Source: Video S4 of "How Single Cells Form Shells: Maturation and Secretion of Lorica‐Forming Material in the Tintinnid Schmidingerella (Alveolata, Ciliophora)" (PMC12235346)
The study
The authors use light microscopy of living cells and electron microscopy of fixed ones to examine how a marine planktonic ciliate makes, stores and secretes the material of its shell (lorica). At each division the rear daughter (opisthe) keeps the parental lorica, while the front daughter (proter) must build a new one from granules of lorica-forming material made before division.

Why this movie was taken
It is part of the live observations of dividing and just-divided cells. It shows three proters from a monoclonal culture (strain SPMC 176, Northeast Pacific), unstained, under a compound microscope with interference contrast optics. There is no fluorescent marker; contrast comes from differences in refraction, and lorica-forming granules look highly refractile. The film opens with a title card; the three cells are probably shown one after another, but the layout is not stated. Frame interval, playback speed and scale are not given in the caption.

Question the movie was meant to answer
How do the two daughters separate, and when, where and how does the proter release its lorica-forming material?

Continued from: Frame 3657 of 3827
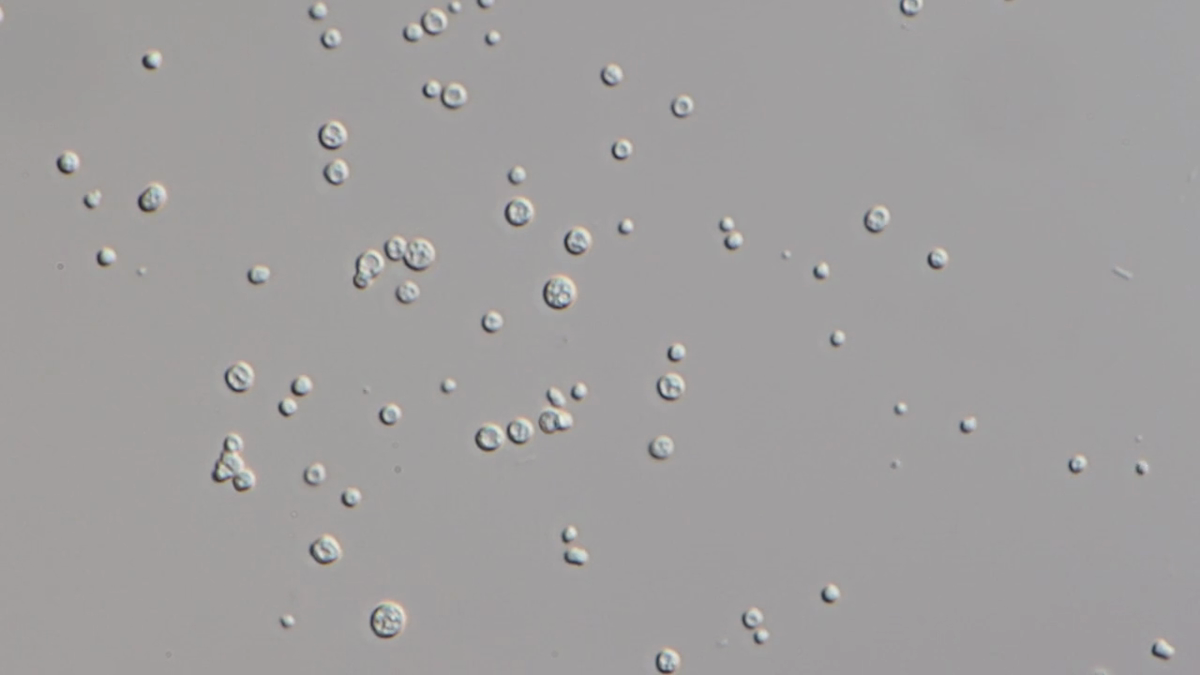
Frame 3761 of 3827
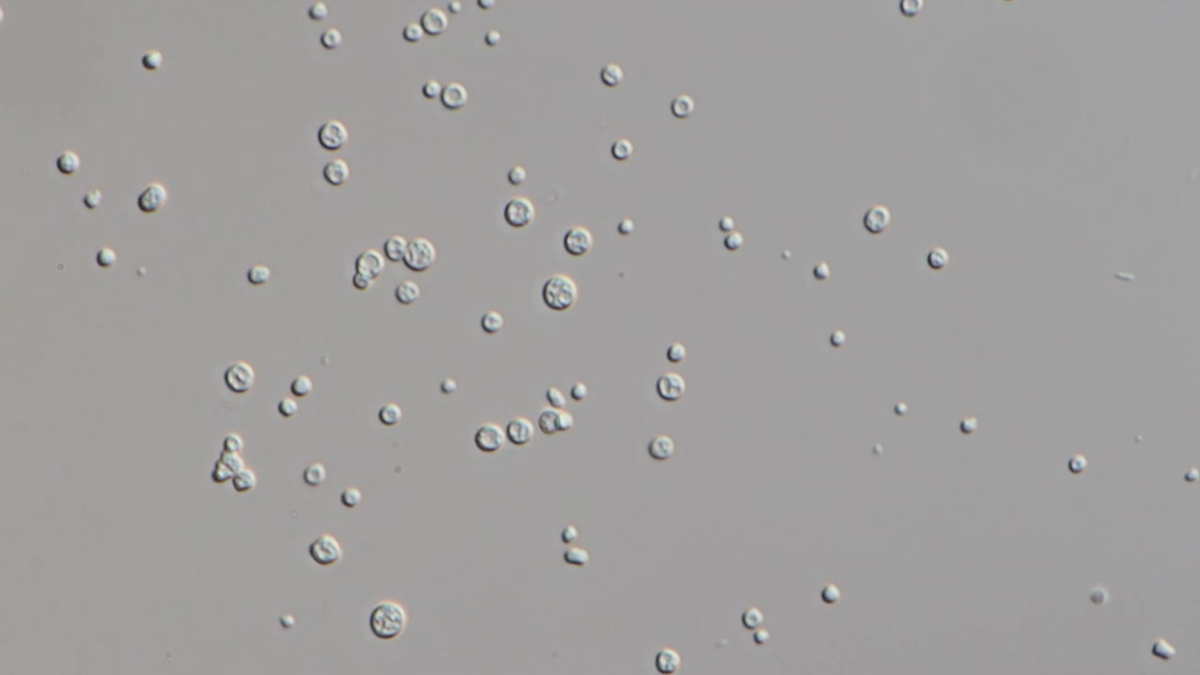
The released globules are now largely holding their form, which suggests that their internal reorganisation has slowed and that none of it leads to a wall without the cell. Outlines and positions stay nearly constant, and the tight cluster and touching pairs keep their boundaries, so contact alone does not make this material fuse over the time shown.

Inside the largest globules, the pale compartments and the thin partitions between them look sharper and broader than before. This sharpening, and a small increase in apparent width, come together with a shift of focus at the start of the interval and hardly progress afterwards, so they are not good evidence that compartments are merging. Watery droplets within a denser matrix, as in phase separation, remain a possible explanation for the compartments. Smaller globules still mostly show a single pale centre or none, so the number of compartments probably depends on how much material a globule holds.

One globule slides away while another, blurred, drifts in above the glass, so not all of them are firmly attached; most others stay fixed.

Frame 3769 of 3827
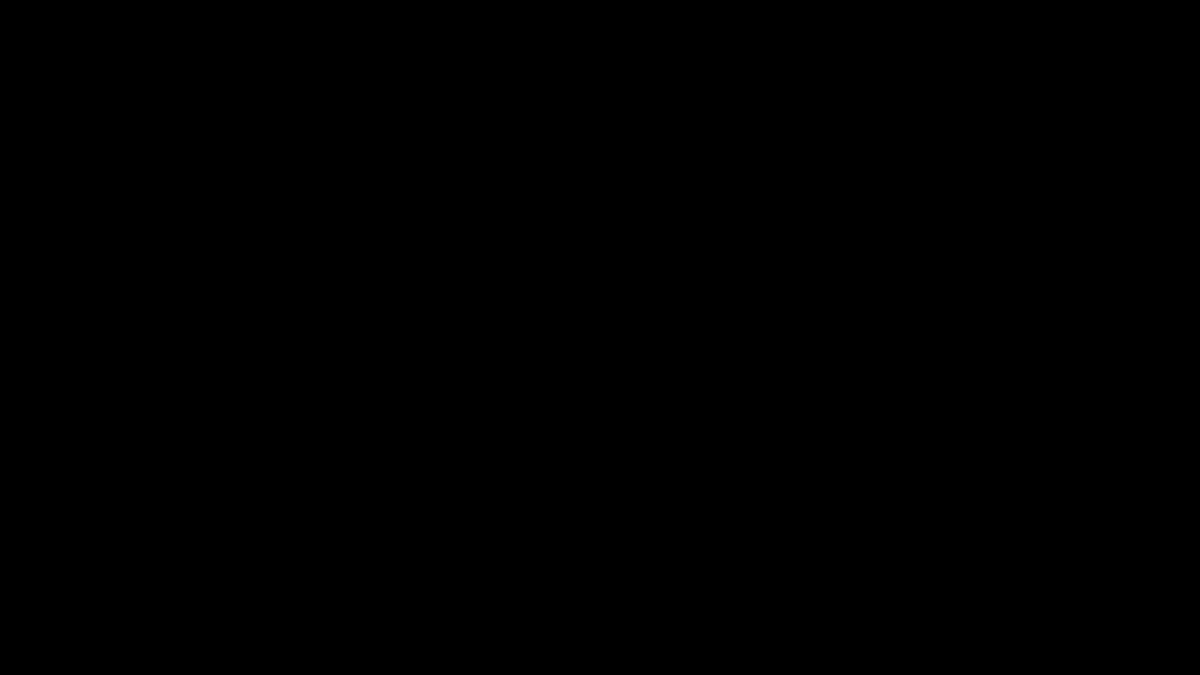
The released lorica-forming material shows no further change, because the film cuts to black just after the last view of the globules. This is the end of the sequence and not dissolution or loss of the material. When last seen, the globules were still separate and sharp-edged, and the larger ones were divided into pale compartments. Their internal change had levelled off, but whether it would resume is unknown.

Across the three pairs, the evidence fits a proter that stocks its material before division, keeps most of it until the bridge parts, then sheds it in small batches. The onset of release was never filmed, because in every pair a cut lies between the separation and the first clear beads. The first proter's pointed corner and the third proter's projection are the likeliest exits, but exocytosis itself and wall building were never seen. Shaping the lorica probably needs the cell, although slide confinement may also have prevented it.

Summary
Before *Schmidingerella* divides, it equips both daughters: each already has a beating crown of membranelles while a cytoplasmic bridge still joins them. The opisthe keeps the lorica and is anchored by its stalk. The proter leaves naked, its surface paved with refractile granules that are probably, at least in part, stored lorica-forming material.

The first pair swung around a bridge that drew out and broke between about frames 267 and 274, leaving a stub on the proter. That proter then shed beads (frames 297–1425). The second pair, shown from about frame 1449, thinned its bridge beside the opisthe's crown; the stub looked free at frames 2145–2171, and beads were present from frame 2325, just after a jump in the film. The third pair swung and was clearly apart by about frame 2836; after a fade, beads surrounded its proter (frame 2865), and more appeared up to frame 3161.

The last sequence, a 4× time lapse (about frames 3185–3761), shows released globules becoming compartmented without a cell. No lorica formed. Frame numbers are not elapsed times, because cuts hide unknown intervals.

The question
The movie answers this partly. Separation is clearest: an off-axis bridge narrows while the daughters turn (frames 49–281, 1449–1940, 2625–2849), and in the first pair the tail recoils within a few frames of breaking. This fits the dorsal bond known from stained dividers [PMC11853588]. Ciliary pull and cortical constriction are plausible causes, but neither was tested.

Release becomes evident only after separation in all three pairs. Its onset and delay are unknown, because a cut comes before the first clear beads each time, and slight earlier release cannot be excluded. Material leaves as discrete beads in small batches (frames 297–1241, 2865–3161), with granules still packed in the cell.

Where is partly answered. The first proter's beads gather again and again at one pointed corner away from the stub (about frames 351–806), and the third's leave beside its projection (frames 3053–3161). How remains open, since no granule was seen crossing the membrane.

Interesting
First, released globules develop rings and then several pale compartments without a cell (frames 3185–3657). Contrast inside five large globules roughly doubles and then mostly levels off, while their width grows only about 5–11% by the end, partly across a refocus; the smallest do not swell. Stored material must swell at least 4.5-fold to make a wall [PMC11853588], so most of that is missing here. The material may separate into dense and watery phases, foreshadowing chambers in the wall. I am fairly confident of the change, but the link to the wall is a guess. Electron microscopy of globules fixed at timed intervals, and varying osmolarity, would test it.

Second, touching globules stay separate and no proter builds a wall here. Yet in the companion film Video S5 irregular, pitted masses lie among round beads beside a proter, so the material can probably merge under some conditions. Shaping may need the cell to hold and mould it, or slide confinement may have disrupted it. The failure here is clear, its cause uncertain. Filming proters in deep chambers and under graded compression would separate these explanations.

Third, the third pair's opisthe holds its pigment in compact bodies, while the proter's is diffuse (frames 2625–2849). Food may be shared unequally or digested at different stages. Confidence is low, since the first proter also has discrete pigmented bodies (frame 1241). Feeding fluorescently labelled algae before division and counting vacuoles in many pairs would test this.

